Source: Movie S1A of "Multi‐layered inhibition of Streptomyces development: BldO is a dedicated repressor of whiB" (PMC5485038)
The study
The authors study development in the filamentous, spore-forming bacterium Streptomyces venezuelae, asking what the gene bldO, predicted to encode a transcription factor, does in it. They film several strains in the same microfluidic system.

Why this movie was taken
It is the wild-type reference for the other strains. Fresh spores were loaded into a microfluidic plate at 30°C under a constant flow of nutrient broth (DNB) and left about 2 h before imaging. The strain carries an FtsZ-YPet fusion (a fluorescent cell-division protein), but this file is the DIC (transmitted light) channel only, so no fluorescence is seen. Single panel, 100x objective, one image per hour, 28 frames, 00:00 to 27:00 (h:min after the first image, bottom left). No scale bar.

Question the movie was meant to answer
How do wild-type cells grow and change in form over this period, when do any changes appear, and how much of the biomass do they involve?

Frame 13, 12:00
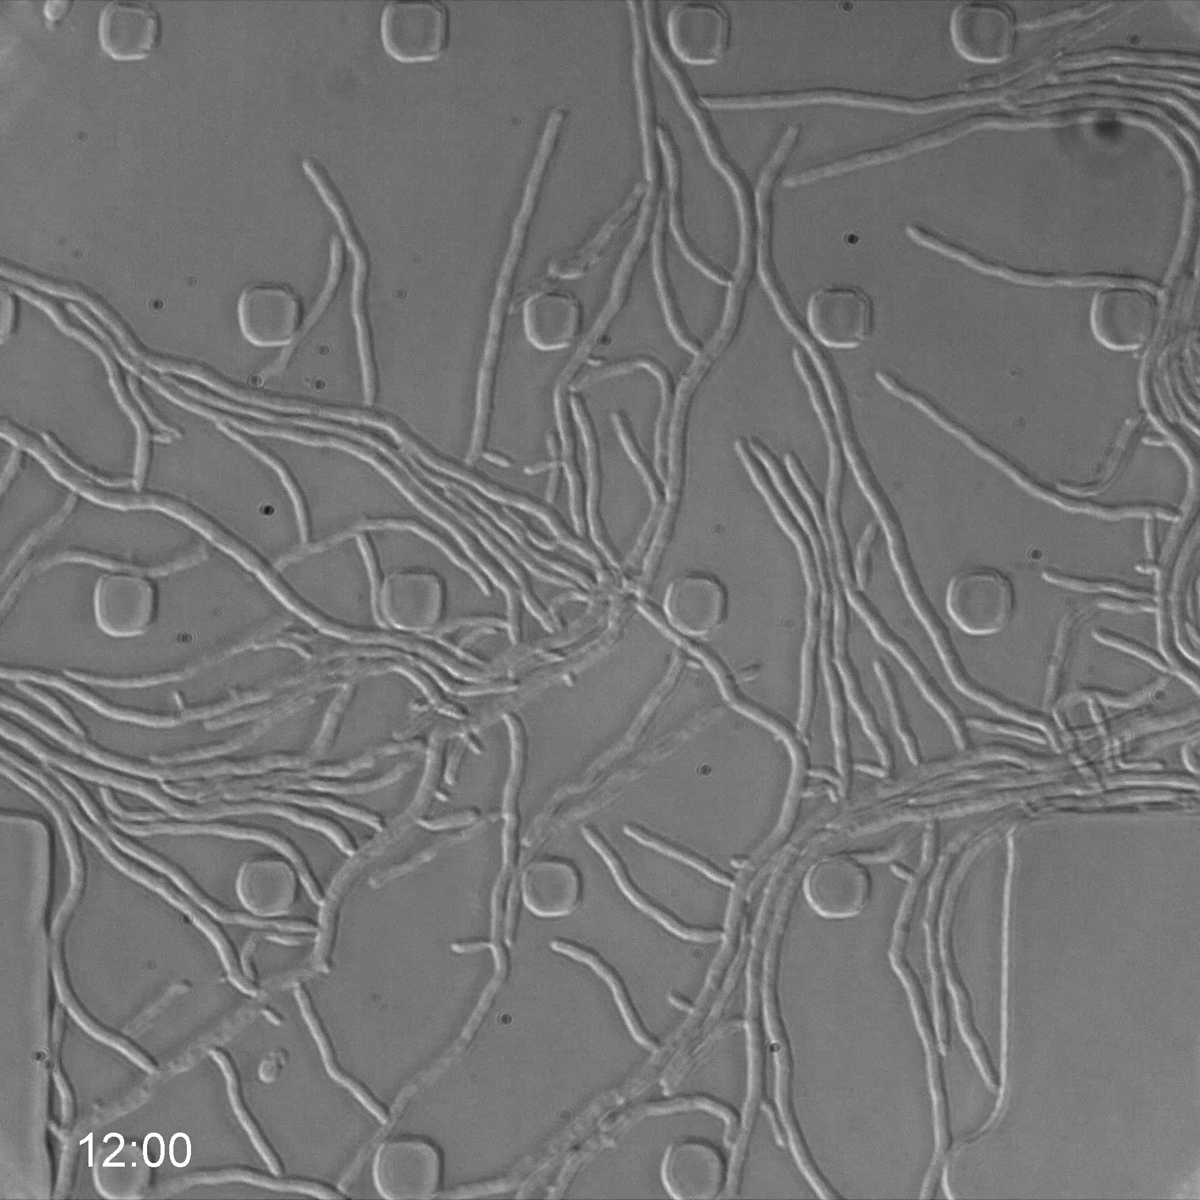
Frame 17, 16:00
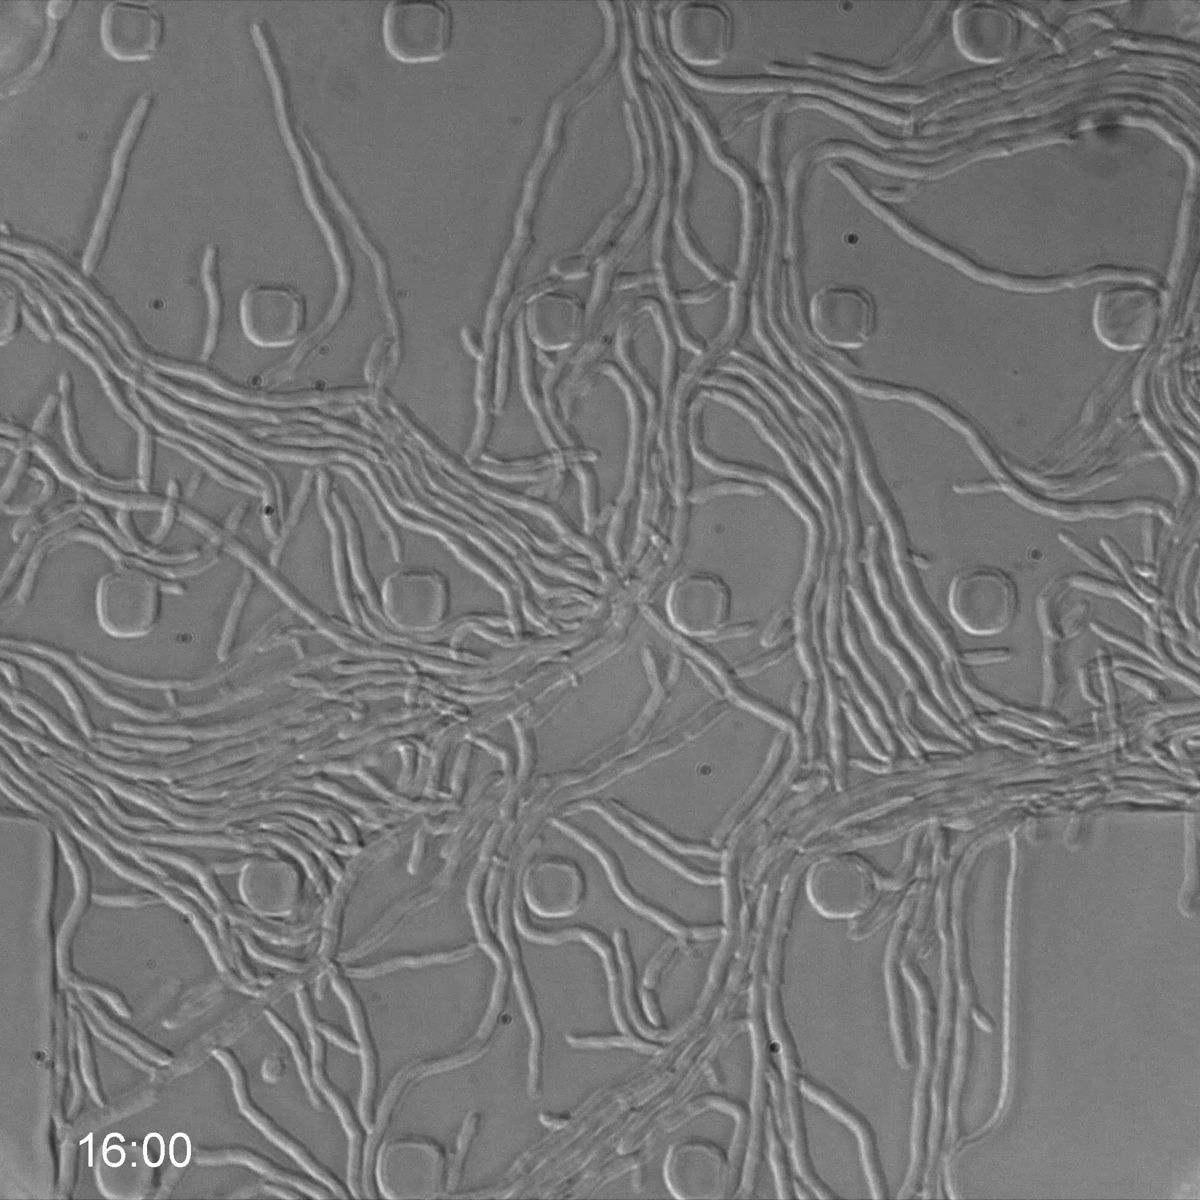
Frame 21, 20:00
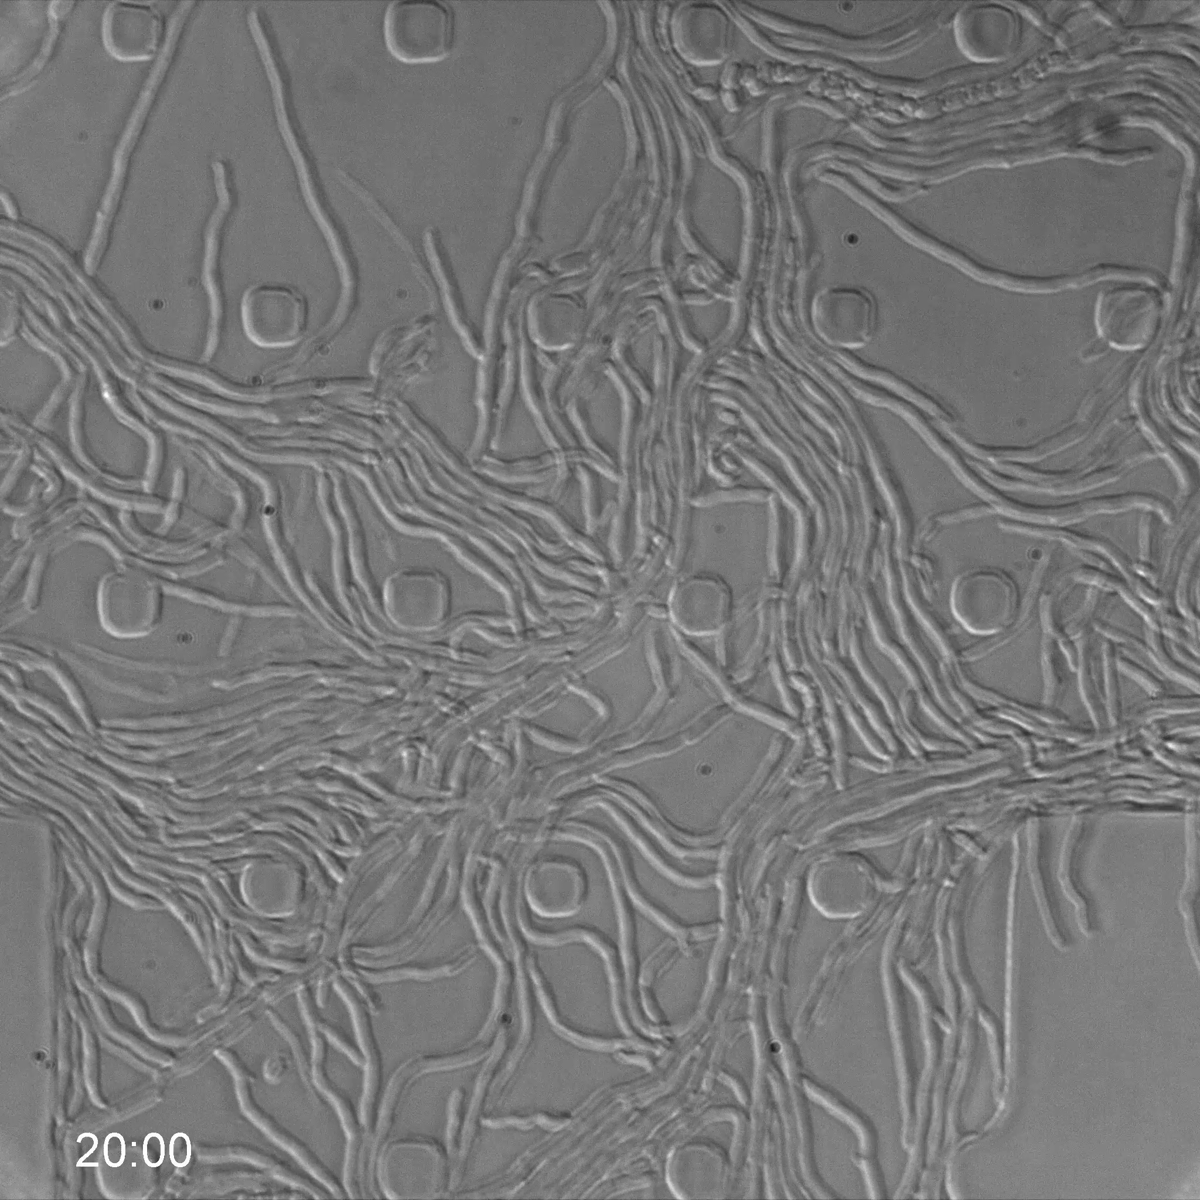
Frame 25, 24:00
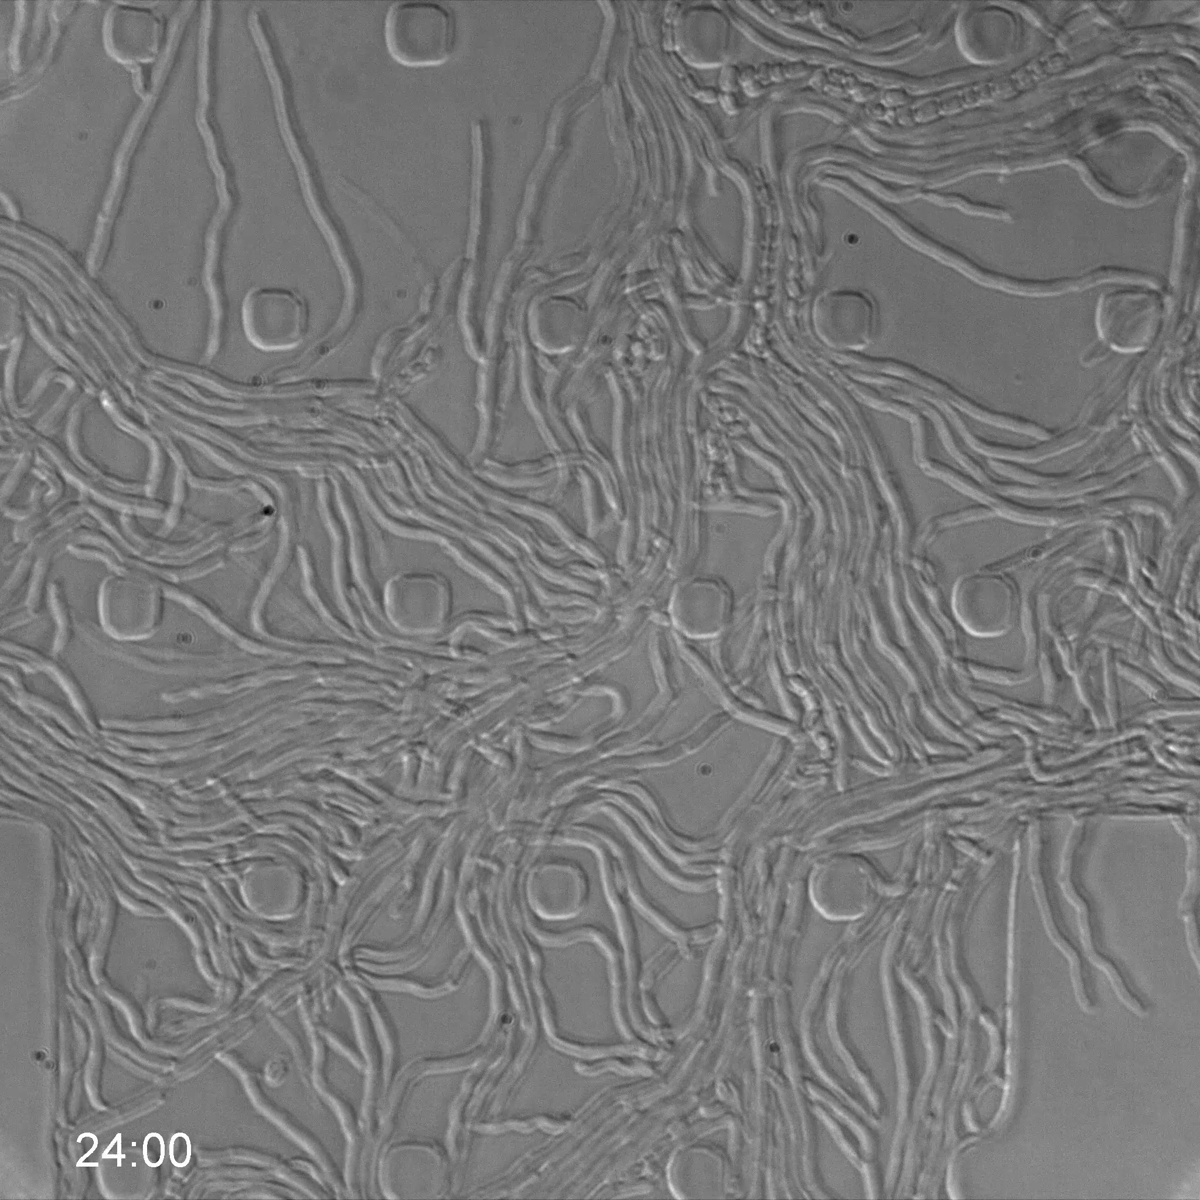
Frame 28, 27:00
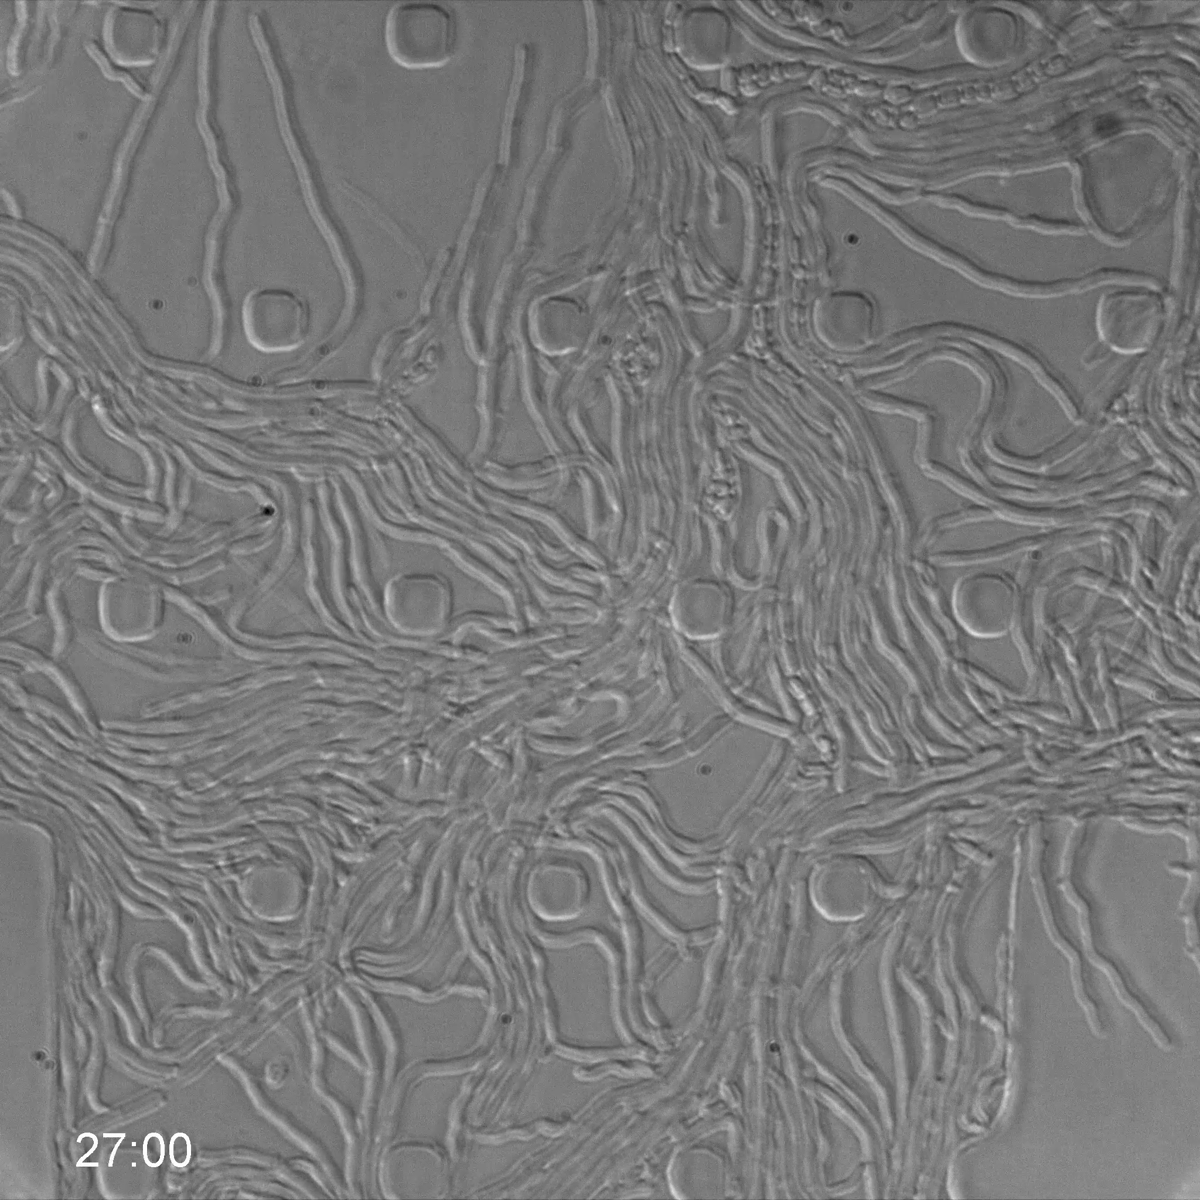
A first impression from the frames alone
A contiguous patch of the oldest mycelium seems to fade together. Seen: the side branch stops after 14:00, stays blunt for hours, then pales and is nearly gone by 23:00. Over about 16:00-21:00 the founder trunk bearing it loses its crisp outline, and several filaments bordering the left mat become ghost lines in a cleared space. Neighbours in the same view stay sharp. Established: cross-walls split the mycelium into compartments, and death of early compartments is reported in other Streptomyces. Inference: connected or adjacent compartments died as a group, so death may spread along filaments or be a shared fate of older mycelium. The notes report single dying filaments, not a patch.

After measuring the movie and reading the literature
A branched compartment of bacterial filaments dies together
In one growing network of Streptomyces filaments, a connected trunk with its branches lost its fluorescent protein within about two hours and then slowly faded, apparently bounded by a cross-wall, while most neighbours carried on.

First, what is missing: there is no viability dye, membrane marker or z-stack, so death is inferred; and the stepwise sequence rests on one case.

Streptomyces grows as branching tubes divided by occasional cross-walls, each built at an FtsZ ring (source text). The first reader saw a patch of wild-type network pale in DIC and suspected a group death. The paired FtsZ-YPet movie of the same field tests this.

The observation holds. A trunk, its short downward branch and two filaments on the upper border of the left mat fade while crossing neighbours stay crisp. The branch tip advances until 14:00, then never moves again. In fluorescence the event comes earlier and more sharply. Above background, trunk signal is 31, 18, 5 and 3 from 12:00 to 15:00, and branch and border filaments fall with it. Some of the first step is shared, since the surviving trunk also dips from 26 to 22. At 14:00-15:00 the dark hyphae still look solid in DIC, which argues against defocus or burial. DIC contrast alone would mislead, because it roughly halves in some live controls too.

The limits suggest compartments. The left edge of the dark block lies where a Z-ring stood at 10:00-11:00. The next stretch, up to a ring of 13:00, keeps its signal at 14:00 and loses it by 15:00; beyond it the trunk survives. The right edge is hidden by live hyphae. The best reading is lysis of one branched compartment held by cross-walls, then of the adjoining one. Age is not the rule: older trunk lives, and branches a few hours old are lost.

A similar fluorescence loss occurs in 1 of 3 other fields, the complemented bldO strain, over about 100 min beside a persisting ring. Its DIC could not be opened, so reduced FtsZ in living hyphae is not excluded there. In the bldO field none of 9 candidate sites viewed was an in-place loss. The bldO reporter movie is a weak test. The step from one compartment to the next repeated in none of the three.

The paper does not discuss the event; Fig. 3A shows the gap unmarked. The phenomenon itself is known: in the same species, wild-type lysis has been filmed stopping at cross-walls, including around branches (PMC5680176), and segment-wise death is reported in S. antibioticus (PMC1249576). What remains is a fluorescence record of a multi-branched case and one delayed neighbour, which chance or a shared local stress could explain. Many events, filmed every few minutes with a viability dye and a membrane marker, would show whether a dead compartment endangers the one next door.

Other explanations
1. Defocus or burial under the mat (about 4%): against, patch filaments are still sharp and in place in DIC at frames 15-16 when YFP has gone. For: DIC relief falls generally as the mat thickens.
2. FtsZ turnover or reduced expression in living compartments (about 12%): would explain the YFP loss; against, tip arrest and the near-complete DIC fade. For the s006 repeat this rival is stronger, as no DIC was seen.
3. Shared fate of the oldest mycelium (about 3%): against, older trunk lives and young branches are lost.
4. Bleaching (under 1%): neighbours in the same exposure keep signal.
Cause of lysis (strain, prophage, programmed death, local stress): cannot be told apart.
A then B in sequence: damage through the shared wall, shared local cause, or chance; one instance, not resolved.

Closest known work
PMC5680176 (opened), nearest: same species, microfluidic time-lapse. Wild-type spontaneous lysis is 'always limited to relatively small compartments', stops at a cross-wall and the neighbour grows on; under lysozyme, a branched segment lyses between cross-walls, and sometimes a branch outlives its trunk. Same: compartment-limited lysis, with branches. Left as new: an FtsZ-YPet record without added lysozyme in which several long branches go with the trunk, YFP is lost hours before the DIC fade, and an adjoining stretch follows 1 h later (n = 1).
PMC8748795 (opened): same species; mutant lacking cross-walls lyses often; no such wild-type sequence in the passages read.
PMC1249576 (opened): S. antibioticus on plates; live and dead segments alternate in one hypha; differs in species, medium, timing and fixed time points.
PMC10989842 (opened): vegetative hyphae of S. coelicolor reported not to lyse in a chip.
PMC4909990, PMC4990651, PMC11302927: search hits only, not opened.

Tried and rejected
A detector of YFP that vanishes without reappearing within 12 px cannot be used as a death count. Main field: 40 distinct sites; the largest (1919 px) is this patch, as are several others, and of 13 other sites checked by eye with DIC none was a clear further in-place death; they were moved or growing hyphae, ladder decay or ring turnover. bldO: 0 of 9 viewed, of 11. s006: 35 sites, 10 viewed; the largest is the repeat, a second is the same hypha earlier, and the rest are movement or ring turnover, with one at the frame edge (16,137) unclear. Small sites remain unviewed, so rarity is not established.
Rejected: 'oldest mycelium'. Not established: stepwise death in s006. DIC relief as a stand-alone sign of death was rejected because live controls also fall.

